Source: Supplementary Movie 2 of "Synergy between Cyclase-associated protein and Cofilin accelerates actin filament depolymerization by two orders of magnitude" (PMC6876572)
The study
The authors use purified proteins and TIRF microscopy to test what budding yeast Srv2 (cyclase-associated protein, which forms hexamers) and Cofilin (Cof1), alone and together, do to actin filaments, especially at the pointed end. No cells are present.

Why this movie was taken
It images labelled Srv2 and actin at the same time, at single-molecule level. Rabbit muscle actin, 10% Alexa-488 labelled (shown red) and 0.5% biotinylated, was grown into filaments anchored along their lengths to the coverslip, then exposed to 1 µM unlabelled Cof1, which is not visible, and 83 nM (hexamers) Cy5-Srv2ΔCARP (shown green), a truncated Srv2 carrying dye. About 78% of hexamers carry at least one dye. There is one merged two-colour panel; a white asterisk marks the filament's pointed end. Acquisition was continuous at 0.065 s per frame; the printed clock (min:s) runs from 0:00 to 2:14. Scale bar 1 µm.

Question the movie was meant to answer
Where and when does Srv2 signal appear relative to the filament, and does the filament change during the recording?

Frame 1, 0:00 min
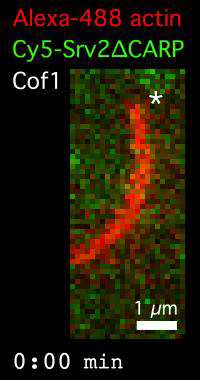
The system is one actin filament, a two-stranded helical polymer with two different ends. ATP-actin adds fastest at the barbed end, then hydrolyses its nucleotide as it ages. In physiological turnover, ADP-actin leaves the pointed end, but unaided this takes seconds per subunit, too slow for the turnover seen in cells. Cofilin binds ADP-actin along the sides, twists the helix and can sever it. Srv2 is known from other work to assist cofilin through its N-terminal half, which forms hexamers and has helical folded domains that bind actin. The C-terminal CARP domain binds ADP-actin monomers and promotes nucleotide exchange; this construct lacks it, so any effect on the filament must come from the remaining regions. The experiment asks whether Srv2 acts along the sides or at the pointed end, and whether subunits are lost there.

At the start the filament is continuous, with nearly 5 µm visible from its pointed end beside the asterisk to where it leaves the field toward the barbed end, so cofilin has not cut this stretch. No Srv2 spot stands out at the pointed end. Scattered Srv2-channel signal on and off the filament is indistinguishable from background, which includes free hexamers, and a hexamer without dye would go unseen. Cofilin occupancy cannot be read here.

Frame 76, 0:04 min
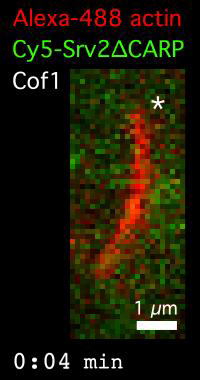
The filament has lost its hold on the barbed-end side. Within the first two seconds, the stretch that had run out of the field swings inward and straightens, and it now ends inside the field with about 4.2 µm of filament visible. This is how a stiff polymer relaxes when a constraint holding it bent is removed. Cofilin severing at or just beyond the field edge is a likely cause, but no cut is visible. A nearby barbed end slipping off its biotin anchor would look much the same. The filament that remains is continuous.

At the pointed end, the tip has drawn back by about one pixel, roughly 0.1 µm or 40 subunits. That hints at depolymerization but is too small to separate from filament movement. Srv2 signal brightens briefly on the filament at 0:03, most clearly over 1 µm from the tip, and is gone by 0:04. This could be a short encounter or a hexamer diffusing past, so no lasting Srv2 binding is established at either the side or the tip.

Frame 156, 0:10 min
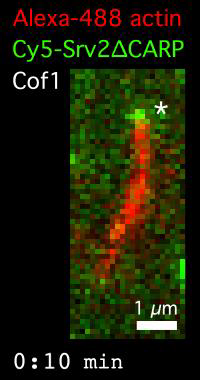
Srv2 has now reached the pointed end: a compact Srv2 spot, brighter than anything on the filament sides at this moment, sits over the last actin signal and slightly beyond it. A weaker tip signal at 0:07 was gone at 0:08, and faint signal was back at 0:09, so hexamers may be visiting the tip repeatedly and briefly. Dye blinking could also produce these gaps.

Side signals appear as well, at 0:05 and 0:09, each gone a second later, which fits short side encounters or passing hexamers. An equally bright spot off the filament at 0:09–0:10 probably marks Srv2 stuck to the glass, so one tip spot does not yet prove specific binding. The tip may have drawn back another 0.1 µm or so, but the Srv2 signal hides its exact edge. The filament still spans about 4 µm without a clear cut, so no Srv2-linked subunit loss is established yet.

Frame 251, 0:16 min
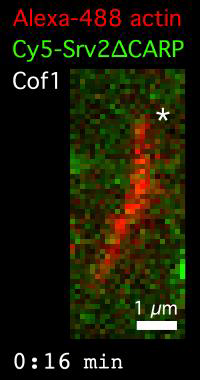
Srv2 leaves the pointed end after a stay of just under two seconds, then comes back. The tip spot, which appeared at 0:09, persists to 0:11 and is gone for about a second. Srv2 signal then returns to the terminal actin from 0:12 to 0:14, less steady but at its peak nearly as bright, and none stands out by 0:16. Two Srv2-channel spots off the filament, probably stuck to the glass, last much longer. Tip signal that goes and returns within seconds fits hexamers binding briefly and exchanging, although bleaching or blinking of their dye could also create the gap.

The second visit lies about 0.1 µm closer to the barbed end than the first, as expected if Srv2 follows a shortening tip, but a shift this small could equally be jitter. The actin tip now lies perhaps 0.1 to 0.2 µm further back, while the other end holds its place. If real, that is some six to twelve subunits per second, far faster than a bare ADP-actin pointed end at about 0.27 per second (PMC10638096). The last stretch of filament looks dimmer, which makes its edge uncertain, and no cut is visible.

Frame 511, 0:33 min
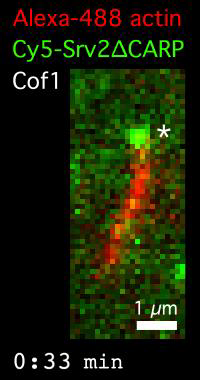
The filament is now clearly losing subunits from its pointed end. Between 0:16 and 0:33 the actin tip retreats by about 0.4 to 0.5 µm, while the opposite visible end and the filament's path stay put, so sliding does not explain it. That is around 150 to 180 subunits, or about ten per second. This supports the rate suspected at 0:16 and is well above that of a bare ADP-actin pointed end. The retreat is gradual, with no visible cut or fragment, which favours end depolymerization over severing.

Srv2 returns repeatedly to this moving end: moderate signal at 0:21–0:22, a clear spot for more than a second at 0:23–0:24 as bright as the one at 0:10, fainter signal up to 0:29, then a very bright cap that lands on the new tip within a few tenths of a second just before 0:32 and is still there at 0:33. Glass-stuck dye would stay at the old position, so specific tip binding is now more likely. Srv2 and cofilin probably loosen terminal subunits together. Shortening also continues between bright spots; undyed hexamers or very brief visits could explain that. Cofilin alone probably could not, since in a companion recording from this study it removed only one to two subunits per second.

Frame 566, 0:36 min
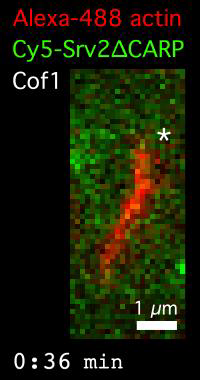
Srv2 leaves the pointed end after a stay of about one and three-quarter seconds. The bright cap keeps nearly the same brightness until about 0:33, vanishes within a few tenths of a second, and does not return by 0:36; only weak signal flickers near the tip around 0:35. Srv2 stuck to the glass near the field edge stays visible throughout, so there is no general loss of dye signal. A steady signal ending in an abrupt drop fits a hexamer unbinding, perhaps along with the actin subunits it held, though bleaching of its dye remains possible. With the spot gone, faint actin shows where its lower part had been, which places Srv2 on or very near the terminal subunits.

No further shortening can be resolved, while the other end and the filament's path hold steady. This does not mean depolymerization has paused: ten subunits per second would remove only about 0.08 µm in three seconds, less than the tip's flicker. This interval therefore cannot show whether subunit loss depends on Srv2 being bound.

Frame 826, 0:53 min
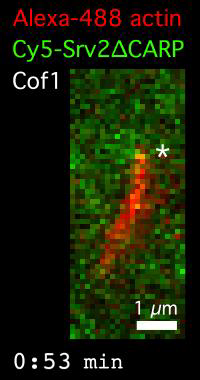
Srv2 keeps coming back to the pointed end, and the filament keeps losing subunits there. Weak Srv2 signal touches the tip at 0:39 and lies just beyond the last clear actin at 0:41–0:42. The brightest cap of this stretch covers the end at 0:44 and is gone about a quarter of a second later. Less intense signal sits on the tip for much of 0:46–0:49 and again at 0:51–0:53. Separate visits cannot be told from one blinking hexamer, but the repeated signal at a receding end strengthens the case for specific pointed-end binding.

The filament's side is not free of Srv2. At 0:38 a spot as bright as some tip caps lies on the filament about 1.3 µm behind the tip, absent a quarter of a second earlier and gone a quarter of a second later. That fits a brief side encounter or a hexamer passing close to it, and no break follows there.

The actin tip has retreated by about 0.3 µm since 0:36, while the other end and the filament's path hold approximately steady. That is about 110 subunits, or six to seven per second. No cut is visible, so terminal loss, probably aided by cofilin, still fits better than severing.

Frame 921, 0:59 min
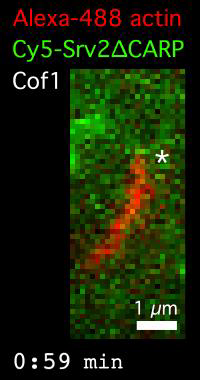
Srv2 visits the pointed end several times in quick succession, and the filament loses a little more of it. A compact Srv2 spot lies on the terminal actin at 0:54, tip signal is present again for about two seconds from 0:55 to 0:56, and a weaker patch sits there from 0:57 to 0:58. In between the signal falls to background, and none stands out by the end of 0:58; faint signal then borders the tip at 0:59. Such stays of about one to two seconds fit binding and release, with blinking still possible. At one moment in 0:56 brighter Srv2 also lies roughly half a micrometre beyond the actin, so that spot is probably a passing or glass-stuck hexamer, like the brief patch far from the filament at 0:59.

The actin tip recedes by about 0.2 to 0.3 µm, roughly 75 to 110 subunits or more than ten per second, although its edge is dim. The barbed-end side swings sideways by a few tenths of a micrometre, so this stretch is probably loosely held and moving thermally, which makes it a weak reference for shortening. No cut is visible.

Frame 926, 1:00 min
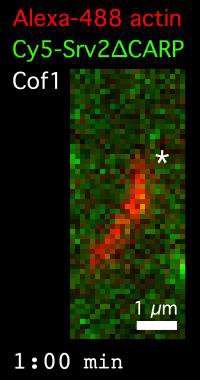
The pointed end now carries no distinct Srv2 signal, and the filament has not measurably shortened. The faint Srv2 signal that bordered the terminal actin at 0:59 is gone a second later, but it was so close to background that it may never have been a bound hexamer, so it should not be counted as another visit.

A broad Srv2 patch well away from the filament disappears over the same second, probably protein drifting through the thin illuminated layer near the glass, while the signal beside the barbed-end half, at the field edge, persists as expected for stuck protein. A small Srv2 spot about half a micrometre beyond the tip is too far away to be acting on terminal subunits.

The actin tip stays within one pixel of its earlier position. At the earlier two to ten subunits per second, one second would remove less than 0.03 µm, so subunit loss could be continuing unseen. No cut is visible.

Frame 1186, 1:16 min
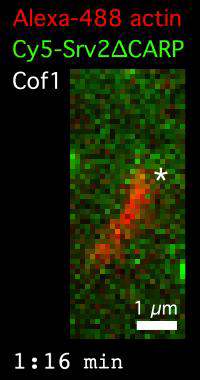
Srv2 occupies the pointed end for much of the first five seconds while the filament loses subunits there. Srv2 signal covers the terminal actin later in 1:00 and again through 1:01–1:02, lapses at 1:03, and returns at 1:04, building to a cap at 1:05 that is one of the brightest yet and then vanishes within about a quarter of a second. That cap could be one hexamer carrying several dyes or more than one hexamer. Visits are sparser afterwards: only a small spot remains beyond clear actin at 1:08, weaker signal is on the terminal actin at 1:09 and 1:11, none stands out at 1:14, and faint signal returns by 1:16.

The actin tip retreats by about 0.3 to 0.4 µm, while the barbed-end side sways but ends near where it began. That is roughly 110 to 150 subunits, or seven to nine per second. The signal at 1:11 sits about 0.2 µm behind the 1:05 cap, matching the moving tip, as expected if Srv2 rebinds each newly exposed end. With no visible cut, Srv2 and cofilin probably strip terminal subunits together, though cofilin cannot be seen.

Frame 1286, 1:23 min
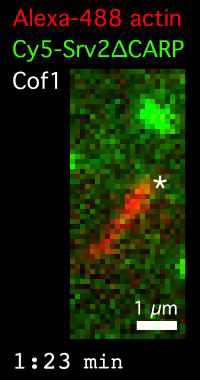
The filament keeps losing subunits from its pointed end, this time without a bright Srv2 cap in any moment sampled. The actin tip retreats gradually by about 0.2 µm, or some 75 subunits at roughly ten per second. The barbed-end side sways and its dim edge moves by a similar distance, so this rate is rough, but the loss continues a longer trend. Visible filament has fallen from about 4.2 µm at 0:04 to roughly 2.4 µm, without a visible cut.

Srv2 gives only faint overlap with the terminal actin, most noticeable at 1:22–1:23, which may be a weakly labelled hexamer or background. Subunit loss therefore does not require a visible, lasting cap. Very brief visits or undyed hexamers could sustain it, or a visit may leave a loosened end behind. Cofilin alone is a poorer explanation, because in a companion recording it removed only one to two subunits per second.

A small Srv2 spot settles roughly 1.5 µm beyond the tip at 1:21 and stays, as expected of protein stuck to the glass. The large, intense Srv2 patch at 1:23 builds up beside it within about half a second. It is probably a cluster drifting near the glass, too far away to act on this end.

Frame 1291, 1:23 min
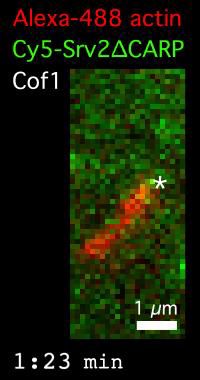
The large Srv2 assembly beyond the pointed end has left within the same clock second, without any visible contact with the filament, leaving only weaker signal near the small spot that was there before it. Such a rapid drop fits a cluster drifting out of the thin illuminated layer, while Srv2 stuck to the glass stays behind. Simultaneous bleaching of its many dyes is unlikely, especially as signal also persists at the field edges.

At the pointed end, Srv2 still overlaps the terminal actin only faintly. One brighter speck sits just beyond the tip, but it is so small that it could be a hexamer arriving or plain noise, and it should not be counted as a visit.

The filament has not measurably shortened: the tip edge stays in place and the barbed-end side only sways slightly. At roughly ten subunits per second, less than 0.03 µm would be lost in this time, so depolymerization may be continuing unresolved. No cut is visible.

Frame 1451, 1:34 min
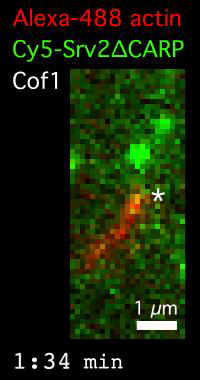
The filament probably keeps losing subunits at its pointed end, but it also moves, so the rate is poorly defined. The actin tip recedes by about 0.2 to 0.3 µm while the barbed-end side swings and shifts by a similar amount. Tip retreat therefore may overstate the loss. Visible length falls by only about 0.1 to 0.3 µm, roughly three to ten subunits per second, with its dim far edge adding uncertainty. No cut is visible.

Srv2 is absent from the terminal actin at 1:24–1:25 and at most faint at 1:26–1:27. From 1:28 it keeps returning for about four seconds, clearest at 1:28 and 1:29, with short gaps and never as bright as the earlier caps, and it has gone by the end of 1:32. It overlaps the end again just before 1:34. This fits several hexamers visiting in turn, or one weakly labelled hexamer blinking.

The Srv2 spot roughly 1.5 µm beyond the tip keeps its place throughout, so it is stuck to the glass. Nearer patches, about 1 µm beyond the tip, come and go at 1:25, 1:28 and 1:34, as expected of clusters drifting through or loosely held there. None of them touches the end.

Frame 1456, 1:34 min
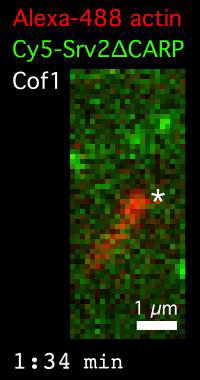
Srv2 leaves the pointed end again within a fraction of a second. The weak overlap on the terminal actin shrinks to a few pixels at the tip's edge, and then the end shows actin almost alone. This fits a hexamer unbinding after a brief visit, but the overlap was faint enough that blinking or noise could explain it.

The nearer large Srv2 cluster beyond the tip fades progressively over the same moment, leaving only weak signal slightly farther away, while the more distant one shrinks to a small spot. Stuck Srv2 at the field edges stays visible, so there is no general loss of dye signal. A loosely held cluster moving out of the illuminated layer fits best, and it never visibly contacts the filament.

The filament tip shifts sideways by about a pixel and the barbed-end side sways, without measurable shortening or a visible cut. At ten subunits per second only a few would leave in this time, so depolymerization may be continuing unresolved.

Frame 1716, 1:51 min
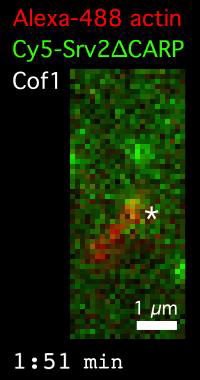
Srv2 visits the pointed end several more times as the filament continues to shorten. A small Srv2 spot caps the terminal actin at 1:37, a weak patch stays there for about a second at 1:38–1:39, and the end is nearly free of Srv2 for most of 1:40–1:46. Signal returns for about a second around 1:47–1:48, and then a broader Srv2 signal covers the last few tenths of a micrometre from 1:49 to 1:51. It sits a few tenths of a micrometre behind the 1:37 spot, so Srv2 again follows the receding tip rather than a fixed place on the glass.

The actin tip retreats by only about 0.15 to 0.2 µm, or 55 to 75 subunits at three to four per second, slower than before 1:23. Srv2 signal at the tip is also weaker and less frequent than in the first minute, but cause and effect cannot be read from that. The barbed-end side sways and the whole filament dims, so this rate is rough, and no cut is visible.

A Srv2 patch appears about 1.2 µm beyond the tip at 1:51, too far away to act on it.

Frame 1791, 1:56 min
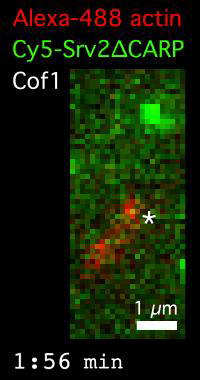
Srv2 leaves the pointed end, shows up briefly on the filament's side, and then flashes back at the tip. The signal covering the terminal actin at 1:51 is gone by 1:52, when a bright Srv2 patch overlies the filament about 1.1 µm behind the tip. That patch has vanished a quarter of a second later. It resembles the side signals at 0:05 and 0:38 in brightness and brevity, so a short side contact is possible, but a cluster drifting past would look the same. Nothing shows that it slid from the tip. At 1:56 a compact Srv2 spot covers the terminal actin for about a quarter of a second, with bare actin there just before and after, which fits a very short visit.

The tip recedes by at most about 0.1 µm, within its flicker, and the barbed-end side keeps swaying, so no loss can be measured. At ten subunits per second, five seconds would remove only about 0.14 µm. The filament did not visibly break after the side signal, so there is still no sign of severing. An intense Srv2 cluster appears about 2.2 µm beyond the tip, too far away to act on it.

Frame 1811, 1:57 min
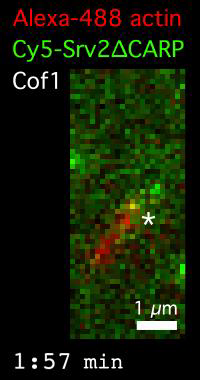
Srv2 signal returns to the pointed end at a low level, and no subunit loss can be resolved. Weak Srv2 signal overlaps the terminal actin partway through this second, becomes more diffuse, then narrows to a small spot on the last clear actin at 1:57. This may be a brief visit by a weakly labelled hexamer, but the signal is too small to establish binding.

A brighter Srv2 spot appears about 0.7 µm beyond the tip and fades slightly. It lies roughly along the path the filament has already vacated, with no clear actin beneath it, so it is more likely a hexamer touching the glass than Srv2 acting on this end.

The intense distant cluster vanishes in about 0.2 s, just as that spot appears. Departure from the illuminated layer fits, and nothing shows that one became the other. The filament sways by about a pixel without a visible cut; at ten subunits per second, loss would be only about 0.02 µm.

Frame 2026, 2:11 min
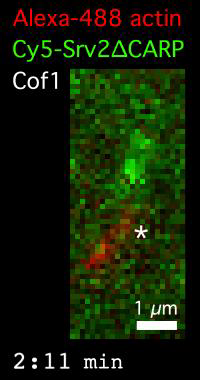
Srv2 visits the pointed end again, and a large Srv2 cluster brushes it. Srv2 overlaps the terminal actin at 1:59–2:00 and is at most faint there at 2:02–2:04. The spot beyond the tip lasts until about 2:01 without clear actin beneath it, which supports Srv2 touching the glass. A small, weak signal lies on the end at 2:09. Then a cluster gathers about half a micrometre beyond the tip and, at 2:10, lies over the terminal actin for a single sampled moment, the brightest Srv2 seen at the end. A quarter of a second later it has left, with the filament still there and no sudden loss of actin. That brevity fits a drifting aggregate better than lasting binding. Weak signal touches the tip again late in 2:10 and is gone by 2:11, when a large, elongated cluster, its brightest part about 1 µm beyond the tip, appears without clear contact with actin.

The actin tip recedes by about 0.3 to 0.4 µm, roughly 110 to 150 subunits or eight to ten per second. The barbed-end side swings by a similar amount, so the rate is rough, but visible length also falls. Since 0:04 it has gone from about 4.2 to 1.6–1.7 µm, averaging roughly seven subunits per second with no visible cut. Some loss at the dim, swaying far end cannot be excluded.

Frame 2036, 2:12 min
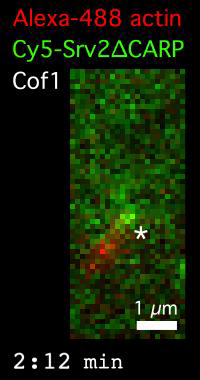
Srv2 arrives at the pointed end again, abruptly. The terminal actin carries no distinct Srv2 signal at first; then a compact spot appears on it within about 0.2 s and is brighter at 2:12, directly over the last clear actin. Such an onset, like that of the bright cap at 0:32, fits a hexamer landing on the terminal subunits, and the further brightening could be a second hexamer, dye fluctuation or noise. Reappearance of a blinking dye already bound there cannot be excluded.

The large Srv2 cluster beyond the tip mostly vanishes about 0.2 s before the spot appears, leaving a diffuse patch farther from the filament that also fades. Nothing shows that it delivered Srv2 to the end. Weaker Srv2 signal about 0.6 µm beyond the tip is too distant to be acting on it.

The filament shifts slightly, without measurable shortening or a visible cut. At ten subunits per second, only about six would leave in this time, far below what can be resolved.

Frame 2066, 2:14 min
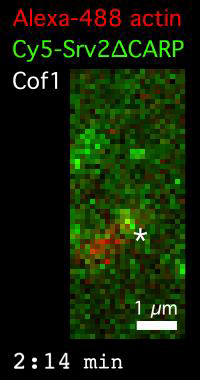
Srv2 signal stays on or beside the pointed end for most of the last two seconds, so the recording closes with Srv2 on the terminal actin. The compact tip spot of 2:12 dims after a few tenths of a second, when more of the terminal actin shows, but signal at and just beyond the end does not fall to background in the moments sampled. A clear spot covers the last visible actin again from 2:13 to 2:14. Rapid exchange of hexamers fits, but so would one hexamer whose dye flickers. Faint Srv2 signal along the barbed-end half at 2:12 is gone almost at once, and the clusters about 1.5–2 µm beyond the tip do not touch the filament here.

The barbed-end side swings, so no shortening can be resolved in this interval. Since 0:04, visible filament has fallen from about 4.2 to roughly 1.5–1.6 µm, averaging some seven subunits per second, without a visible cut. In a companion recording from this study, cofilin alone removed only one to two subunits per second. With Srv2 recurring at the receding end, this supports Srv2 and cofilin stripping terminal subunits together, although that comparison uses other filaments.

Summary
An actin filament has two different ends, and unaided, ADP-actin leaves the pointed end slowly, at about 0.27 subunits per second (PMC10638096). Cofilin binds along filament sides. Srv2's hexameric N-terminal half is known from other work to assist it; this construct lacks the CARP domain that binds ADP-actin monomers and promotes nucleotide exchange. By 0:04 the filament had released its bend on the barbed-end side, through severing or anchor loss near the field edge. Then the pointed end receded gradually, and visible length fell from about 4.2 µm at 0:04 to roughly 3.4 µm at 0:36, 2.3–2.4 µm at 1:23 and 1.5–1.6 µm at 2:14. That averages seven to eight subunits per second, with no cut seen within the remaining filament. Srv2 visited this moving end repeatedly, for a fraction of a second to about two seconds (for example 0:09–0:11, 0:23–0:24, 0:32–0:33, 0:44, 0:55–0:56, 1:04–1:05, 1:49–1:51 and 2:12–2:14). Srv2 and cofilin probably loosen terminal subunits together, but cofilin was invisible.

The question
The movie answers it well for place and change, less well for timing. The filament shortens progressively, mainly from the pointed end, although the swaying, dim barbed-end side makes rates rough. Srv2 signal stands out at the moving pointed end in about 40% of sampled moments, against about 2% off the filament and one to eight percent along its sides, the higher value nearest the tip. It follows the tip, which glass-stuck dye would not do. Side signals were fewer and lasted about a quarter to half a second, the clearest at 0:05, 0:38 and 1:52. Visits came and went, but single losses are too small to resolve, so the movie cannot link a visit to subunit release. Blinking and undyed hexamers blur dwell times. This movie has no cofilin-only control, but in a companion recording cofilin alone removed only one to two subunits per second, while adding full-length Srv2 at a higher concentration made loss more than ten times faster.

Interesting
First, shortening continued when no bright Srv2 spot was sampled at the tip (1:16–1:23), faster than cofilin alone in the companion recording. Srv2 may act in very brief visits, leave a loosened end behind, or be undyed. A mouse N-terminal CAP fragment stays on pointed ends for only about 0.4 s (PMC6876575), which makes short visits plausible. Confidence is low to moderate. Test it by varying Srv2 concentration and dye fraction while measuring tip occupancy and loss rate.

Second, biotinylated subunits, at 0.5%, should occur about every 0.5 µm, so the end probably passed several, yet no long pause was obvious. Srv2 and cofilin may release even tethered subunits, or few biotins were attached. Confidence is low, given the flicker of the tip edge. Test it with higher biotin densities and finer tip tracking.

Third, large Srv2 clusters appeared near the filament (1:23, 1:34, 1:56, 2:11), and one lay over the pointed end for a moment at 2:10 without visible damage. A smaller spot stayed in one place from 1:21 for more than twenty seconds, so some Srv2 sticks to the glass while larger clusters drift past. They could be aggregates, perhaps carrying released actin. I am confident they exist, but not of their cause. Test it with Srv2 alone, with and without actin, and by mass photometry.

